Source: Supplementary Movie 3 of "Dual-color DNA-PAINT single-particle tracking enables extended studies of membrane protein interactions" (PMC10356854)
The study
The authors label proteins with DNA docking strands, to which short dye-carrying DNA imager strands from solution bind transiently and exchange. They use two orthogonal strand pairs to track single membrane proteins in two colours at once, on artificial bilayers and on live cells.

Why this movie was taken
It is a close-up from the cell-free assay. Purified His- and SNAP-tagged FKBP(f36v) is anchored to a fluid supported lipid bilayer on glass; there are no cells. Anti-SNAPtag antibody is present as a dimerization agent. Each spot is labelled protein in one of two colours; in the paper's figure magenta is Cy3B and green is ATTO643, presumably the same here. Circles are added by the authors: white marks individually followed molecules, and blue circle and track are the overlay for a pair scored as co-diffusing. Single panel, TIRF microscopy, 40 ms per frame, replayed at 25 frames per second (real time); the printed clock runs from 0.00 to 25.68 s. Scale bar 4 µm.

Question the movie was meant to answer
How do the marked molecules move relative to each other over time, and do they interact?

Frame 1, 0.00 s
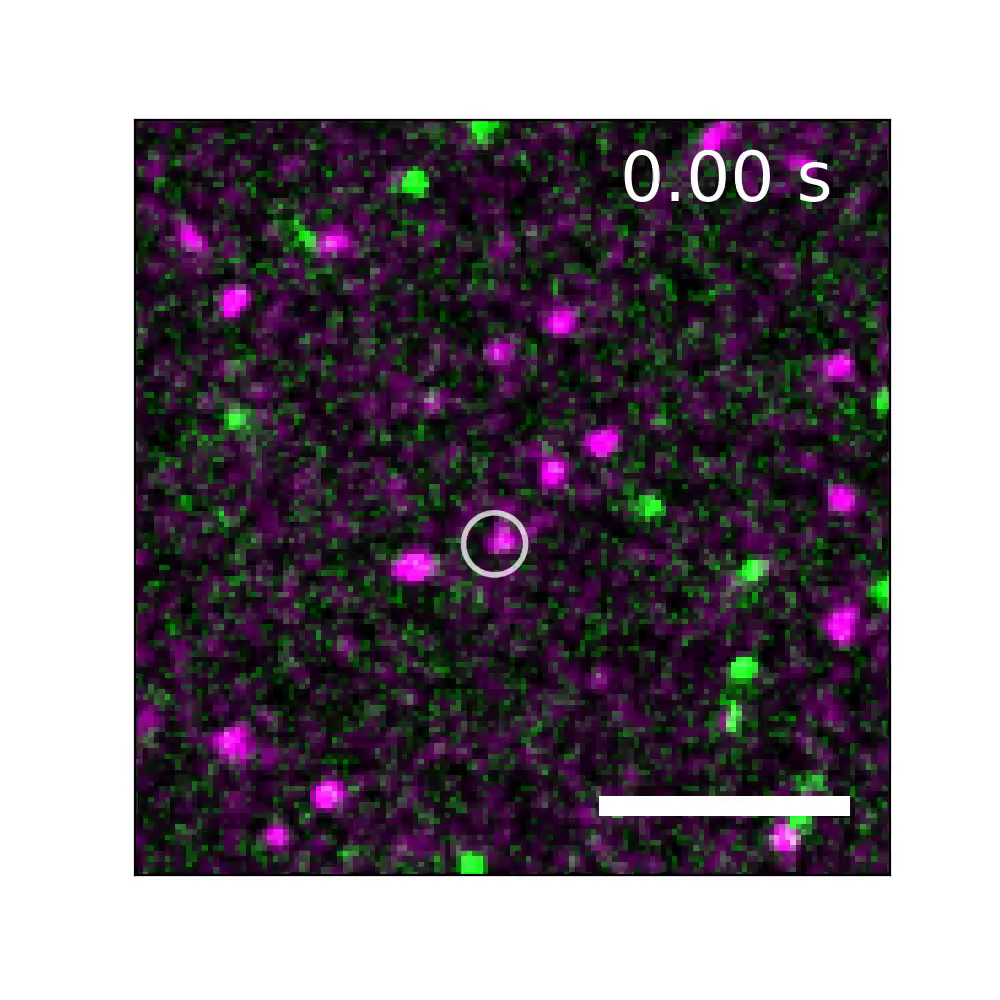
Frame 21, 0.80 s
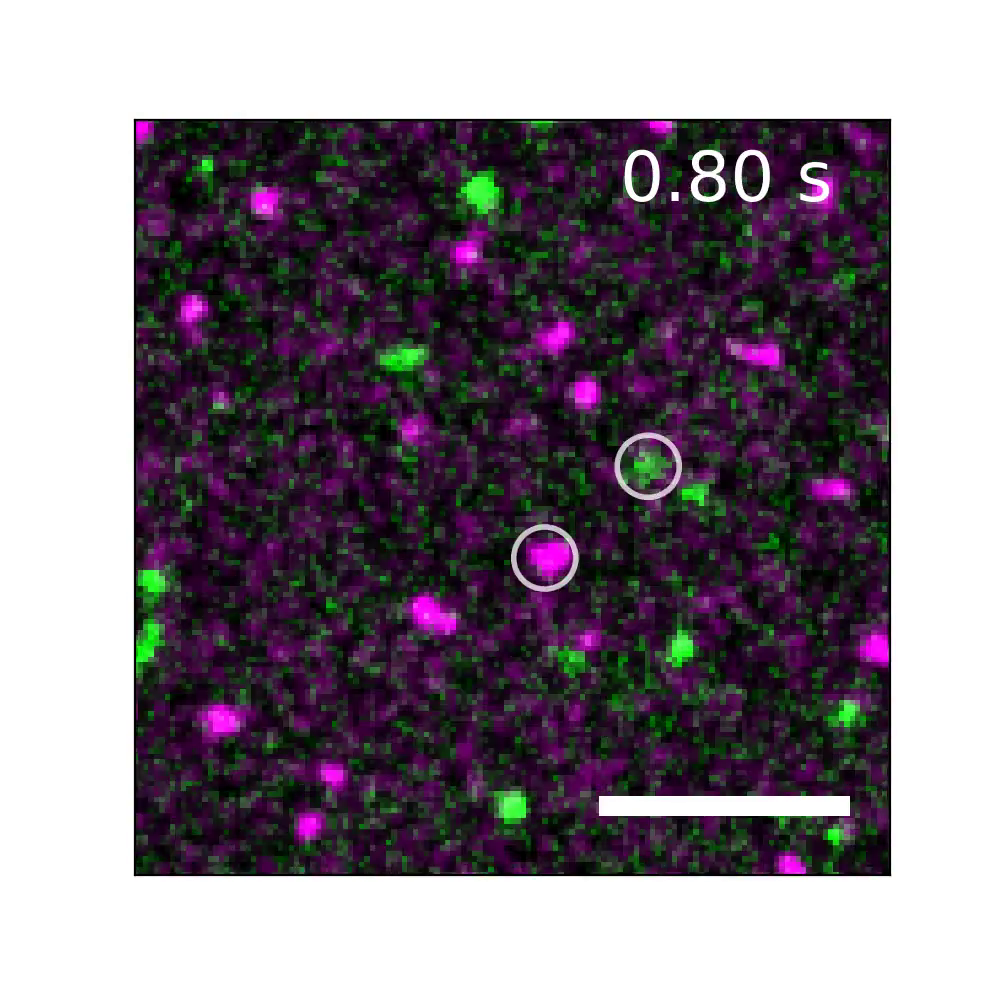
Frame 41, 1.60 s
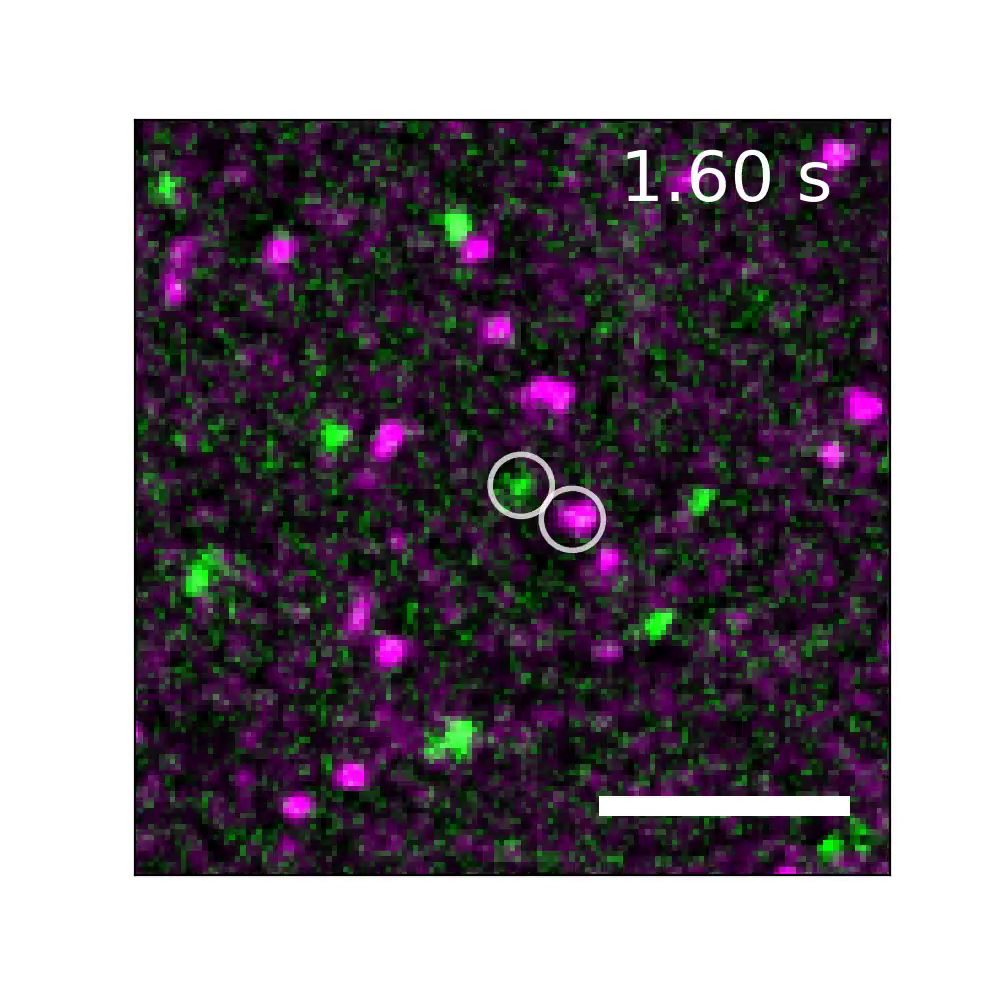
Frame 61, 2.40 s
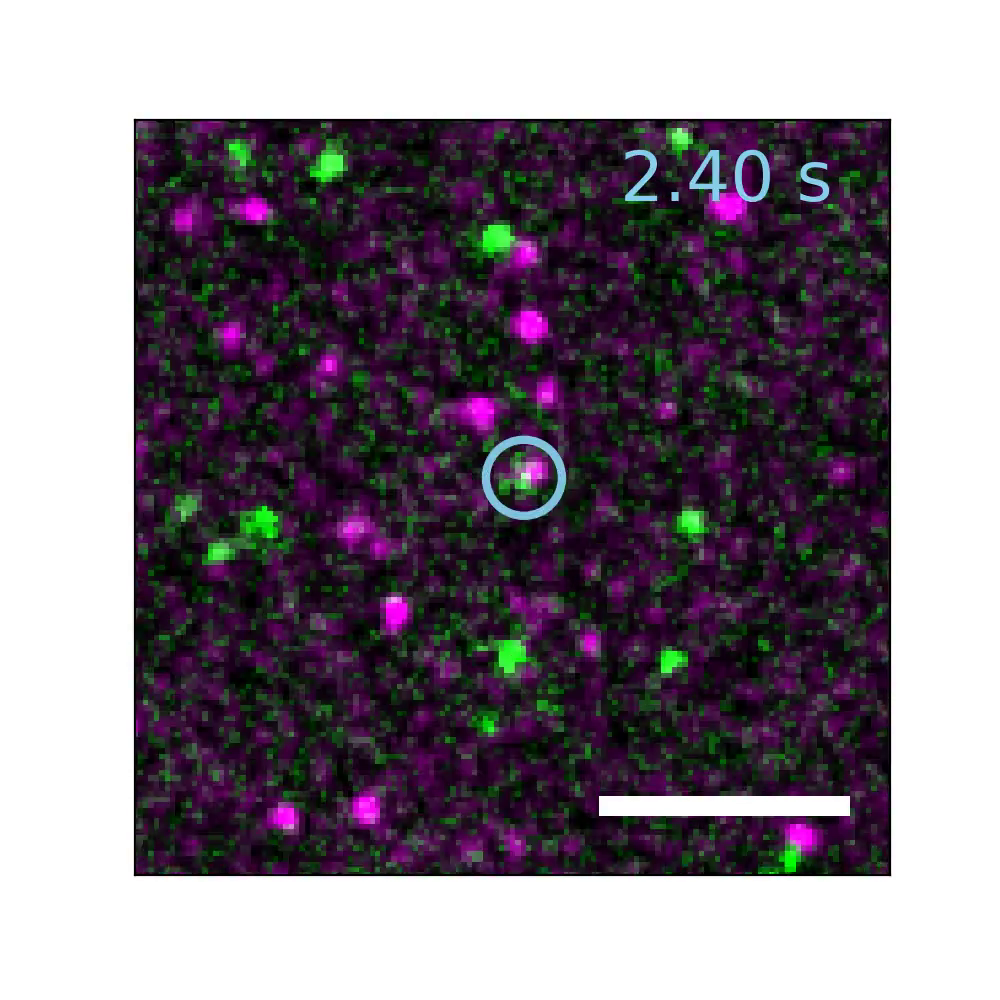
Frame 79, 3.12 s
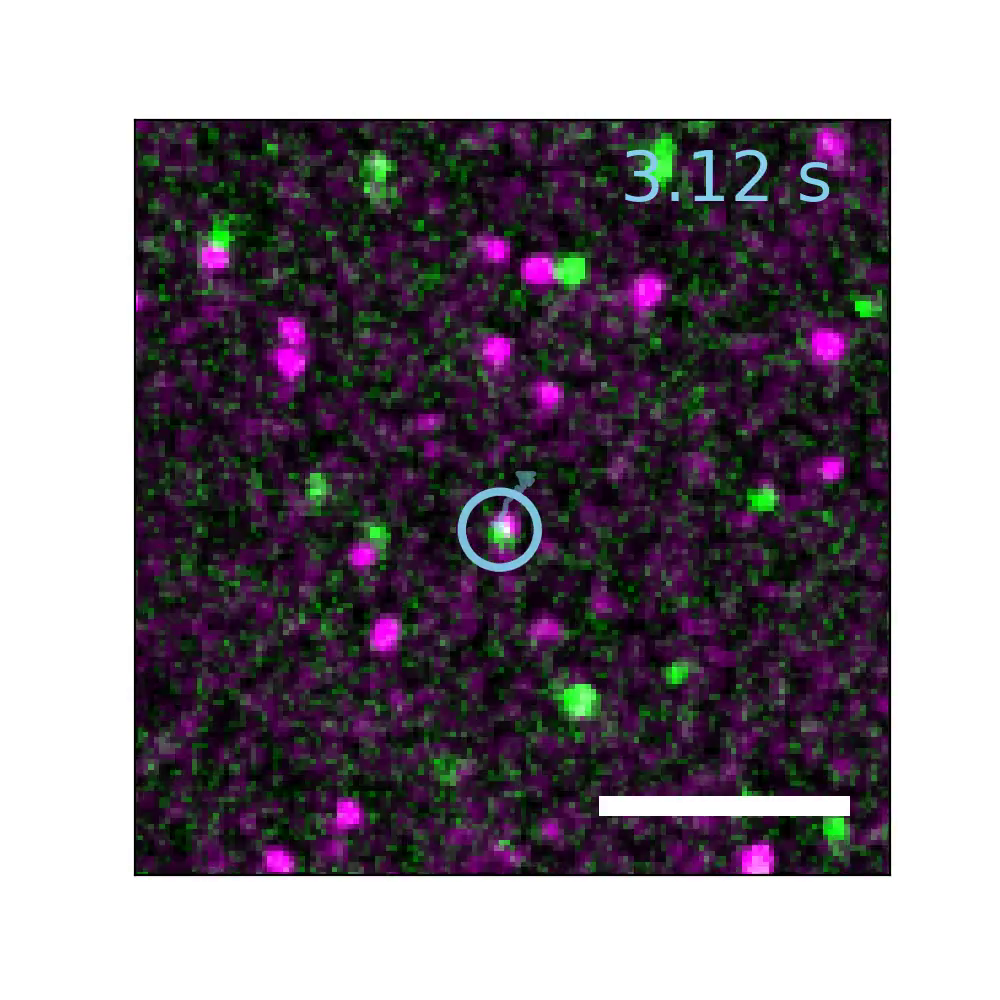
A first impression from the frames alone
The same protein shows different mobility depending on its label: Cy3B is nearly all slow, ATTO643 splits into slow and fast. Seen: my notes measure nearly all Cy3B-labelled proteins at about 0.1-0.4 µm²/s. ATTO643-labelled proteins fall into a similar slow group and a fast group near 0.6-1.5 µm²/s. Expected: one purified protein on one bilayer should give the same distribution in both colours. Inference: if the slow Cy3B proteins were randomly formed antibody dimers, many should carry an ATTO643 partner, yet only one lasting two-colour pair is evident. That leaves three options: mostly unlabelled or same-colour partners, a separately prepared Cy3B batch that was already multivalent or pre-bridged, or a label-specific drag or sticking effect. Each would bias how two-colour tracking counts dimers.

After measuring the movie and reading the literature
Same protein moves slower in one colour
In one recording of an artificial membrane treated with antibody, copies of a protein carrying one colour label were mostly slow while copies carrying the other were a mix of slow and fast; in the one comparable recording, with a small-molecule crosslinker instead of antibody, the slow group was absent, which points to this sample rather than to the dye.

What cannot be tested comes first: with one antibody movie and no swap of dye or aliquot, the cause of this difference cannot be established.

What is seen is solid for this one recording. One protein, FKBP-SNAP on a fluid bilayer with anti-SNAP antibody, moves differently by colour. Only 5 of 59 Cy3B tracks but 23 of 56 ATTO643 tracks exceed 0.5 um2/s. A linking-free analysis gives Cy3B one population near 0.17, while ATTO643 needs a slow and a fast one. The order holds in 3 of 3 time thirds and 4 of 4 quadrants, and in every one of 200 resamplings with 6.4 s blocks.

Four measurements limit it. At longer lags a Cy3B fast share appears (0.15, 0.23), against 0.45 and 0.53 for ATTO643, so 'nearly all slow' becomes 'about three-quarters to all'. A narrow link radius removes the significance (p=0.28). Simulated fast Cy3B spots of average brightness are found, but half-bright ones are lost more often when fast (23/60 and 13/59, against 30/54 slow). And after the marked pair separated, its two members moved about equally.

Is it the dye? Probably not. In Movie 1, with AP20187, Cy3B is the faster colour in 11 of 12 frame pairs and the slow share is 4% or less. Fig. 1h shows the same order. Is it random two-colour dimers? No: unmarked Cy3B spots show no excess of ATTO643 neighbours (3.3% vs 4.8% shuffled), and only 2 of 59 tracks keep one for 0.4 s, while the marked pair passes in 242 of 245 frames.

One marked pair offers a clue. Its Cy3B member moved at 0.17 before pairing, its ATTO643 member at 0.77, the pair at 0.15, like the paper's antibody dimers (0.16). This is one molecule and about 20 steps.

Inference: the separately labelled Cy3B pool was already heavier or multivalent in this sample. One-arm antibody loading, chance sampling of a small field and missed dim fast spots all remain possible.

The paper plots per-label mobility only without antibody, with the opposite order; for antibody it gives pooled dimers. Label- and preparation-dependent mobility is a known kind of problem (opened). The useful point is a caveat: two-colour dimer counts that assume equal pools need per-colour mobility in each sample. Separately, pixel spacing suggests the scale bar may be 5 um rather than 4, which leaves the contrast unchanged.

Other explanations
A. One-arm antibody binding (state ML in the paper's model) slows a protein about as much as full dimerisation, and loading is biased to the Cy3B pool. For: slow spots without visible partner; a slow Cy3B molecule captured an ATTO molecule without slowing. Against: no colour-specific K_B reported, nothing measured directly. About 15%.
B. Local or chance sampling of few independent molecules, in a crop chosen around a dimer. For: one quadrant has Cy3B 0.28 fast, one has ATTO only 0.16. Against: same order in 3/3 thirds and 4/4 quadrants; both colours share the bilayer. About 15%.
C. Detection artefact: dim fast Cy3B missed. For: half-bright fast spots are lost 1.5 to 2.5 times more often than slow ones; lower Cy3B display contrast. Against: average-brightness fast spots recovered; no fast Cy3B at 80 ms at any of five thresholds, ATTO fast at all five; densities similar; fast Cy3B seen in Movie 1, which has better contrast. About 12%.
D. Intrinsic Cy3B or poly(TC) drag or sticking. Against: opposite order in Movie 1 and Fig. 1h. About 5%.
E. Random antibody dimers with mixed partners. Against: no two-colour excess. About 3%.
Other, about 5%.

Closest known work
Nearest opened: PMC10356854 (source): same proteins and labels, per-label monomer D without antibody; opposite order. Left as new: the larger, reversed asymmetry in the one antibody movie and the lack of visible partners for the slow Cy3B proteins.
PMC8295357 (opened, passages): one-colour DNA-PAINT tracking of origami; spread of D attributed to varying anchor number; supports multivalent slowing, no two-pool comparison.
PMC3913624 (opened, passages): dyes differ in bilayer affinity, and it cites dye-altered protein diffusion; no tracking of one protein in two labels.
PMC3774629 (search opening only): hydrophobic dyes create immobile molecules in tracking; here the slow pool is mobile.
PMC11301680 (search opening only): fluorophore photophysics may bias mobility estimates in live cells; related in kind.

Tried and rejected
Long-lag shuffled background: contaminated by slow molecules still nearby, Cy3B D biased to 0.09; replaced by fitted background. Narrow link radius hides the effect. Intrinsic dye drag and random mixed dimers: disfavoured as above. Loss of fast Cy3B by blur: excluded for average-brightness spots, not for dim ones. Checks returned nothing and a check failed; Movie 1 was analysed only in 17 frames. My Movie 1 D values at 80 ms (about 1.0 and 0.7-0.8) are about twice Fig. 1h, unexplained, so only the order is used.

